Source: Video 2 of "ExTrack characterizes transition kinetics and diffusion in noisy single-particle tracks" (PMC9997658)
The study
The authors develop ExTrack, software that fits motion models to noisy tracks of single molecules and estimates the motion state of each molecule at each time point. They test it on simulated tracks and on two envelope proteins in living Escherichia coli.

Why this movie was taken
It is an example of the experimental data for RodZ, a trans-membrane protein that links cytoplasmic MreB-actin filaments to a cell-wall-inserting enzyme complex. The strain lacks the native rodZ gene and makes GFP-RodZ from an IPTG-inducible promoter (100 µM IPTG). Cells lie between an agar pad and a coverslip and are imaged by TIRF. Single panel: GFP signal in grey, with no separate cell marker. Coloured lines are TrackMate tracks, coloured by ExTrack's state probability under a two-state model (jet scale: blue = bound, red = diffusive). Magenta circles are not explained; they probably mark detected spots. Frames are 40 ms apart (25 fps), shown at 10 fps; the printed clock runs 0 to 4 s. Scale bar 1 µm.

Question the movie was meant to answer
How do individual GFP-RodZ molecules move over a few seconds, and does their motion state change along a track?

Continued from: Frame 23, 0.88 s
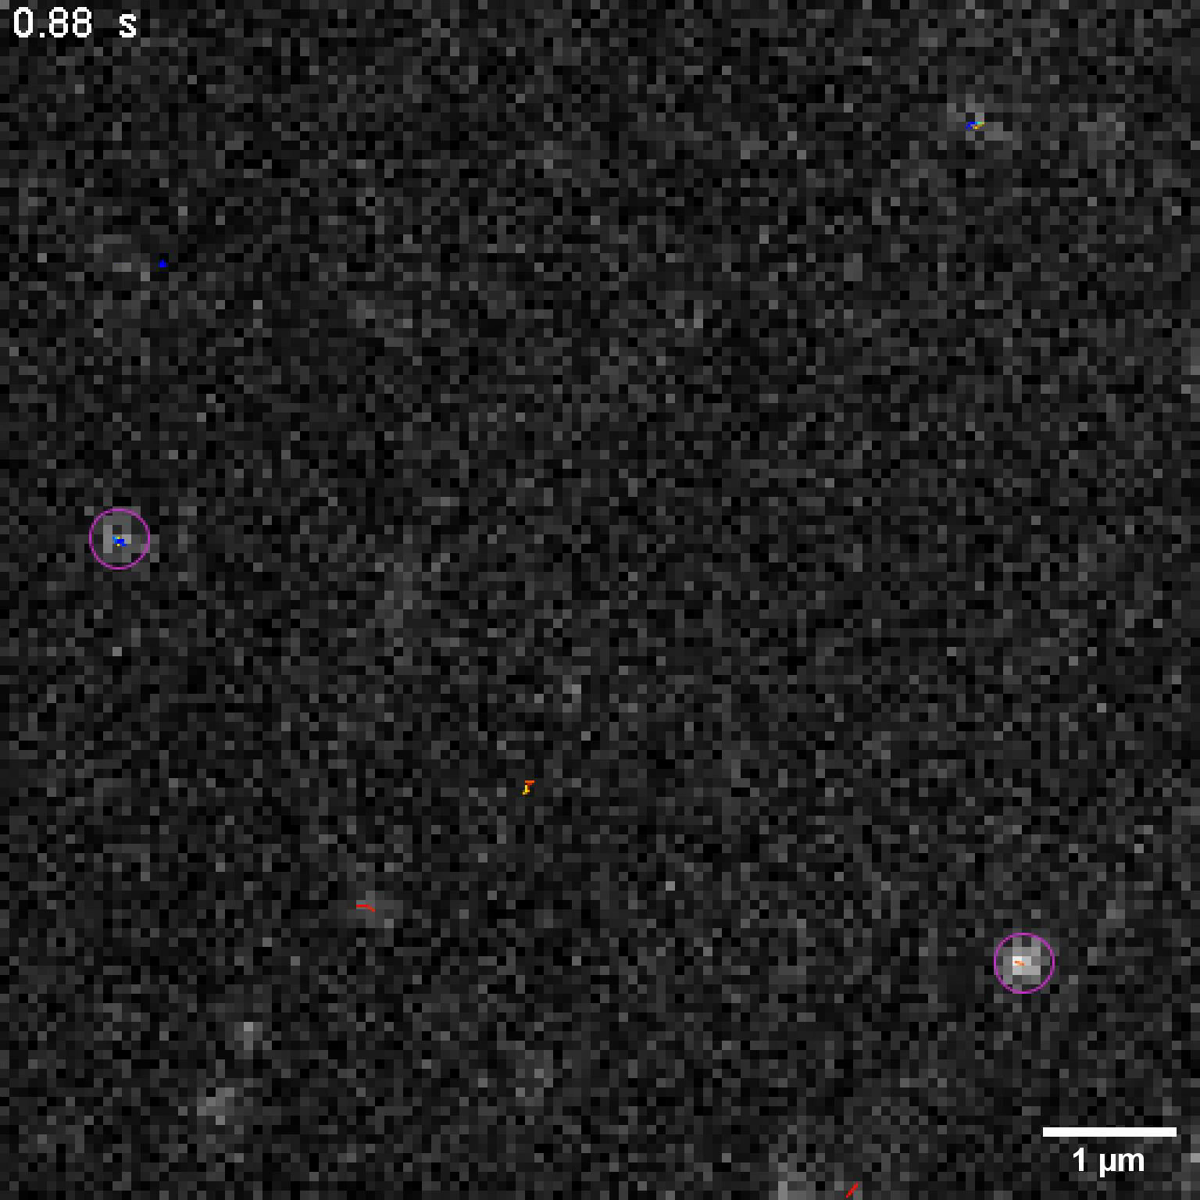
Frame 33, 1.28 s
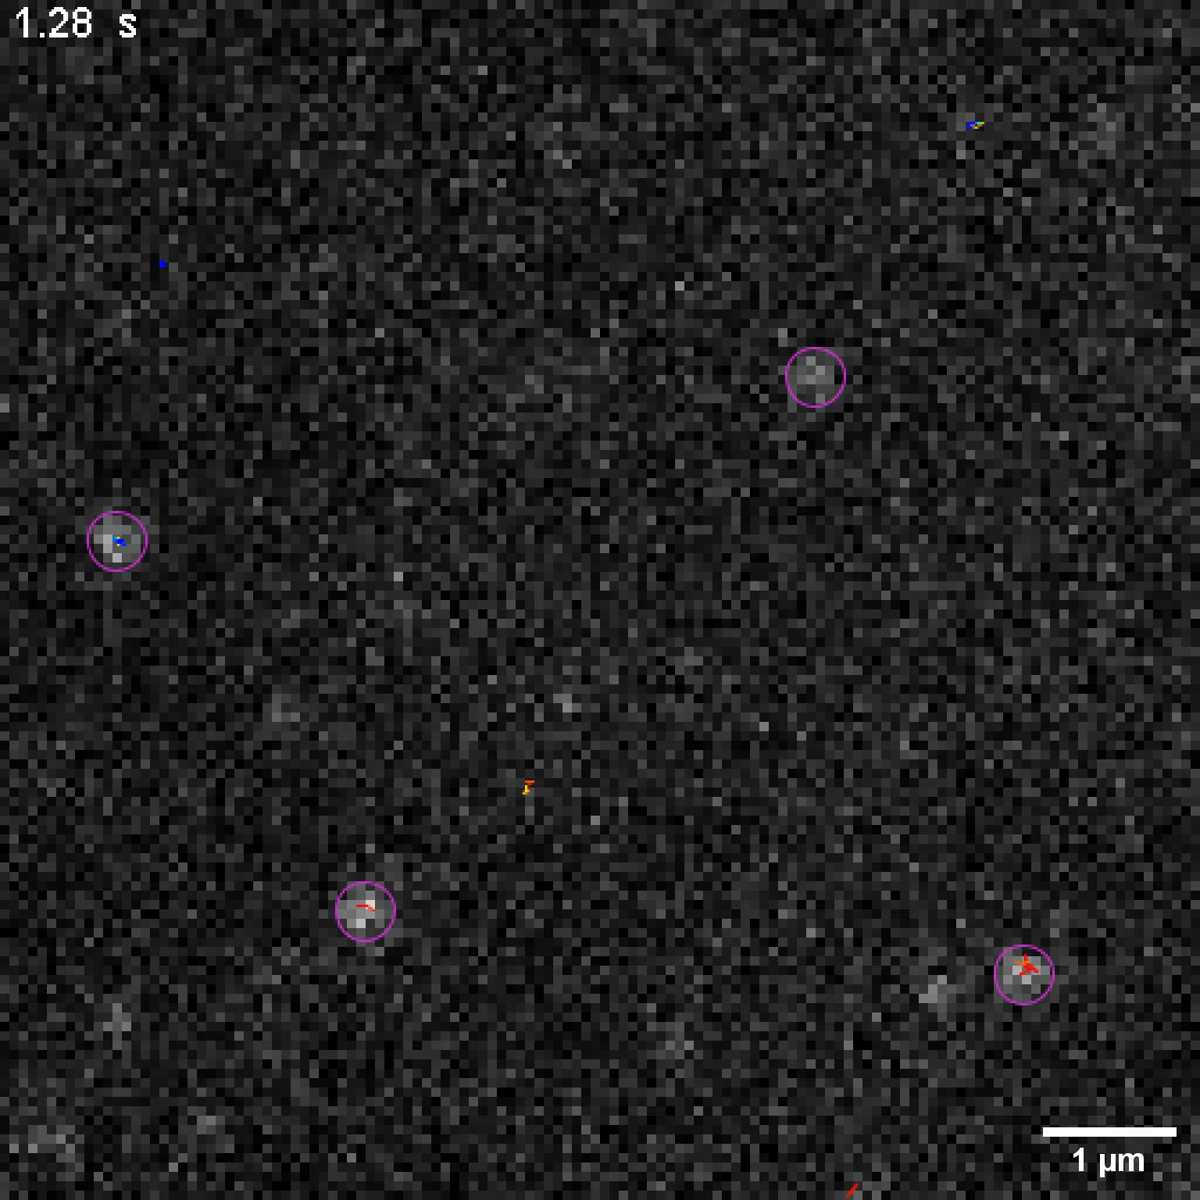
Three RodZ molecules persist locally over these 0.4 s, but they are not equally still. The left one keeps its site to about 20-30 nm, missing a detection at 0.96 s while still faintly visible, as expected for one anchored in a slow wall-synthesis complex.

The lower-right molecule scores mostly diffusive, yet its track folds back on itself within roughly 0.2 µm. Its displacement still grows with time, from about 60 nm in 40 ms to about 130 nm in 0.3 s. Slow diffusion at roughly 0.01 µm²/s, below the average 0.042 µm²/s reported for freely diffusing PBP2 (PMC7089770), would explain this as well as a confined membrane patch or a flexible tether. Its neighbour, about 0.65-0.7 µm away, reappears near one place, further supporting two molecules.

The uppermost lower-left molecule returned by 0.92 s and is still within about 100 nm of its earlier track at 1.28 s. Its fading was therefore probably a blink or defocus, and the one-directional shift I described did not continue.

The upper-right site is dark or nearly so again, leaving bleaching or release possible. A faint molecule newly detected above centre could have diffused in or recovered from a dark state.

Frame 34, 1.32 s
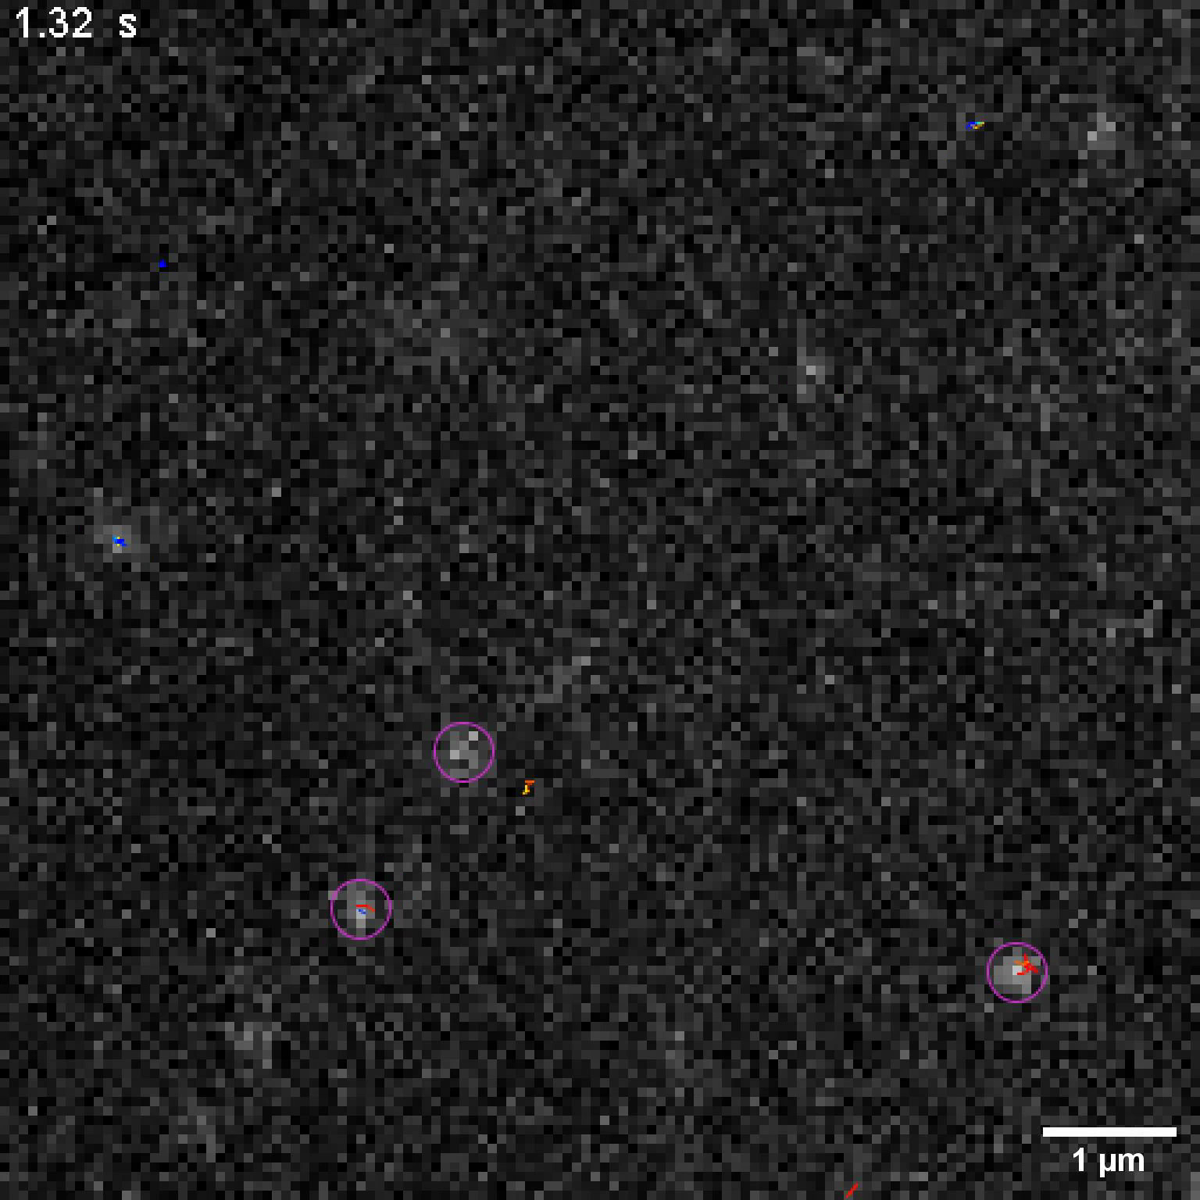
The lower-left RodZ molecule now carries a short bound-scored stretch beside its earlier diffusive-scored track, so its motion may have slowed, as expected if it were captured by the MreB-wall-synthesis machinery. The evidence is weak: it moved only about 40 nm in this frame, the two stretches come from either side of a detection gap, and they overlap in space. It could have been loosely held throughout, or a second RodZ could occupy the site.

A new RodZ molecule became detectable above it, where nothing distinct stood out at 1.28 s. It lies about 0.55 µm from the central molecule's old track. A diffusing partner protein of RodZ, PBP2, averages 0.042 µm²/s in other work (PMC7089770), or about 0.08 µm in 40 ms, so emergence from a dark or defocused state is likelier than one long step.

The left and above-centre molecules lost detection but remain visible in place, so neither was released. The lower-right one shifted about 60 nm and stays within the area of its folded track.

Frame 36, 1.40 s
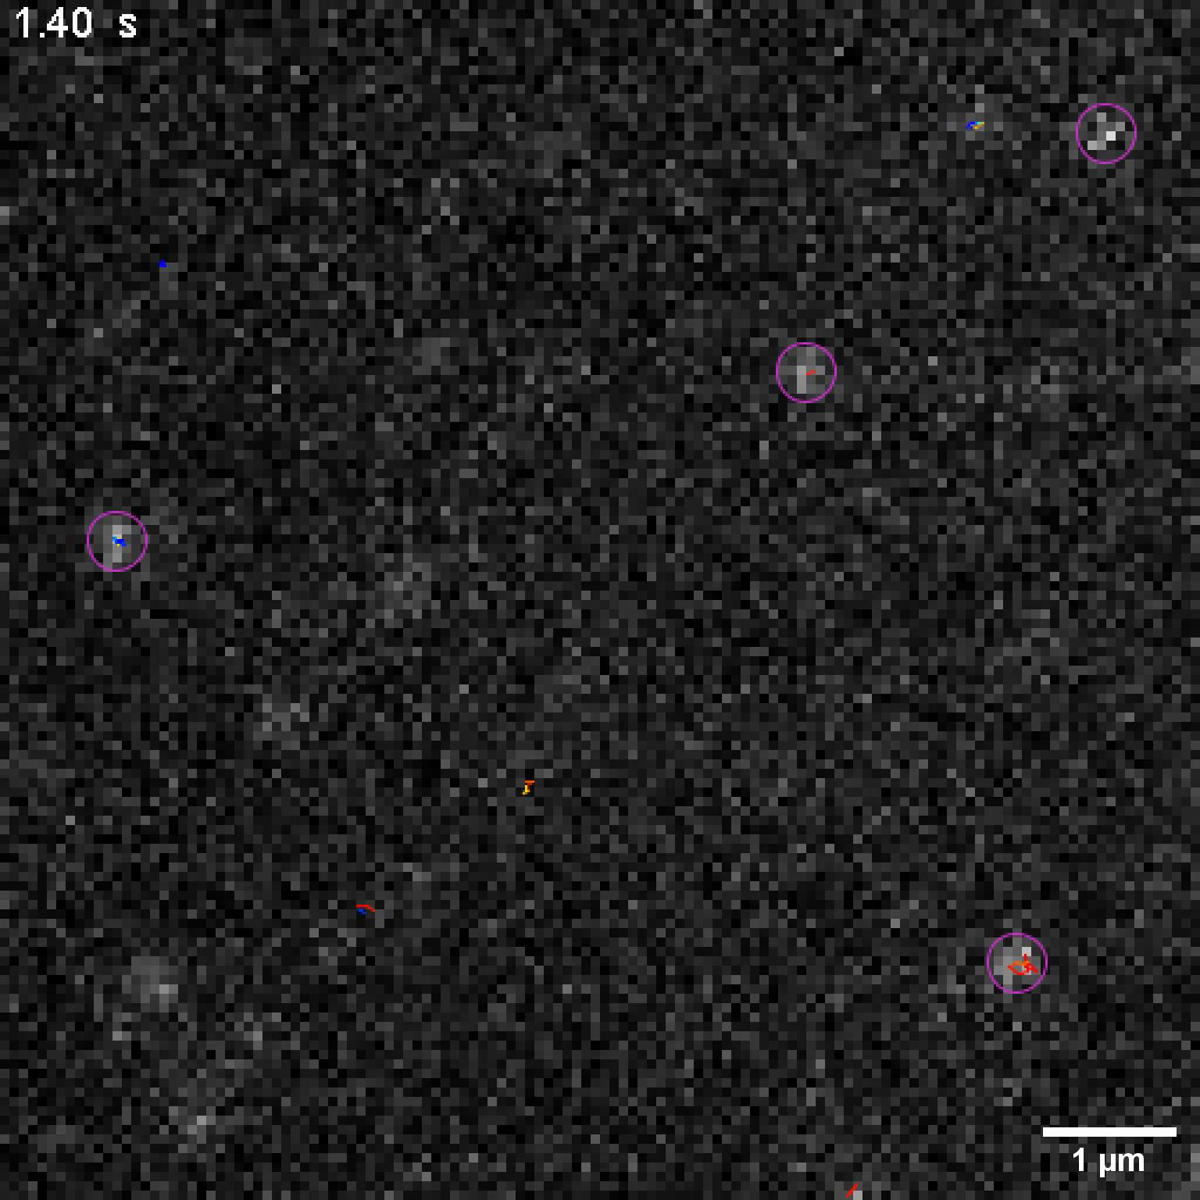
The lower-left RodZ molecule gives slightly better support for holding: it moved less than about 20 nm to 1.36 s, was still bright then, and vanished by 1.40 s. Such abrupt loss fits GFP bleaching or blinking, though release followed by fast diffusion would look the same. Capture by the MreB-wall-synthesis machinery remains a guess.

The left molecule is detected again at its old site, still bound-scored, as expected for an anchored one. The above-centre molecule has a first, diffusive-scored step of about 60 nm, yet it stays near its 1.28 s position, so this is weak evidence of free motion. The lower-right molecule again steps about 50-80 nm but doubles back, which either confinement or slow diffusion would allow.

The RodZ molecule new at 1.32 s was gone by 1.36 s, so it may have been a brief blink or a fast diffuser. A broad, undetected haze at lower left at 1.40 s could be a molecule moving during exposure or out of focus. The newly detected far-upper-right molecule was already faintly visible there at 1.32 s, so it did not just arrive.

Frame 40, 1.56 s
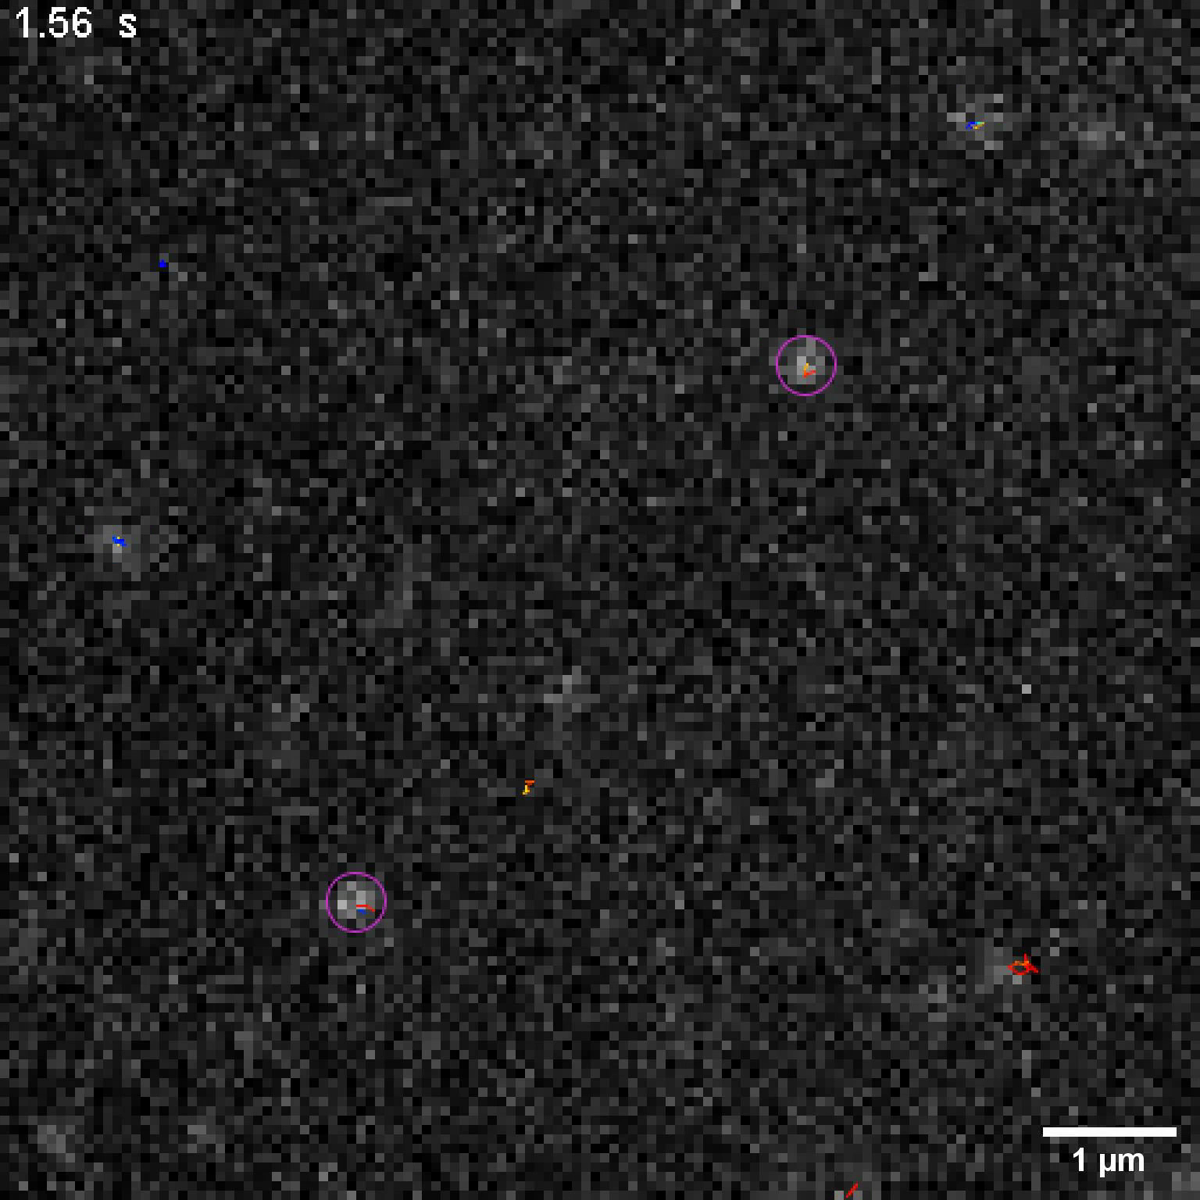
The RodZ molecules mostly switch between visible and dark while keeping their sites, so GFP blinking or focus changes explain these dropouts better than release. The lower-left molecule, lost at 1.40 s, shone brightly again at 1.48 s, all but vanished at 1.52 s and returned at 1.56 s, always within roughly 100 nm. Repeated release and recapture there is less likely, though another RodZ could occupy the site. Renewed signal at the upper-right molecule's old site makes permanent bleaching less likely there too.

The left molecule stays bound-scored and in place through 1.52 s, then remains as a fainter patch, as expected if anchored. The above-centre molecule, followed in every frame, stays within about 100 nm and its score has become less diffusive; it may be loosely held, or its first diffusive-scored step was partly localization error.

By contrast, the broad lower-left haze disappeared by 1.44 s, leaving fast motion, blinking or defocus possible.

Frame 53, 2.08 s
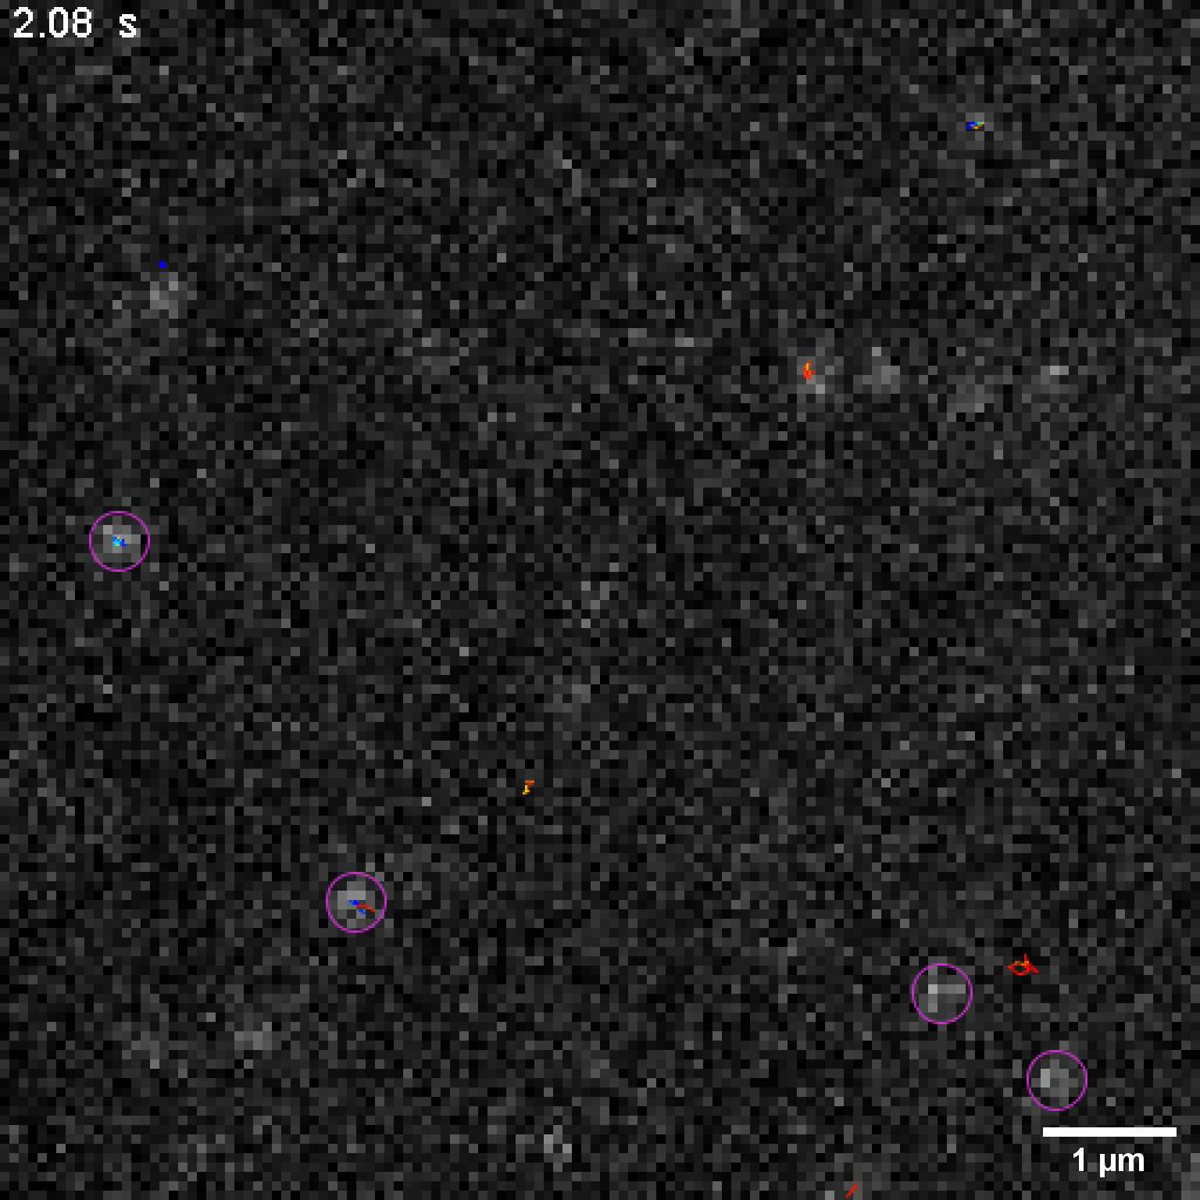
The contrast between held and locally mobile RodZ sharpens here. The lower-left molecule, missed in three frames while still faintly visible, ranges over only about 60 nm and is within about 20 nm of its 1.56 s position at 2.08 s. Its latest track is mostly bound-scored, which strengthens the case for anchoring, probably in a MreB-wall-synthesis complex. The left molecule also keeps its site through dim frames, with no clear directed drift, though at tens of nanometres per second little would be expected in 0.5 s.

The above-centre molecule instead shifted about 130-140 nm between 1.64 and 1.72 s and its track is again diffusive-scored, so its earlier less diffusive score did not mark a lasting hold. It then dimmed, and signal is back near the same place, favouring a loose tether or confinement over escape.

At lower right, the diffusive-scored molecule's signal has been lost since about 1.72 s, while its neighbour brightened where it was already faintly visible. A RodZ newly detected about 0.9 µm from the lost one is unlinked by any track, so escape, bleaching and blinking all remain possible. An undetected spot also appears at 2.08 s about 0.25 µm from the upper-left molecule's old site; it could be that molecule, displaced, or another RodZ.

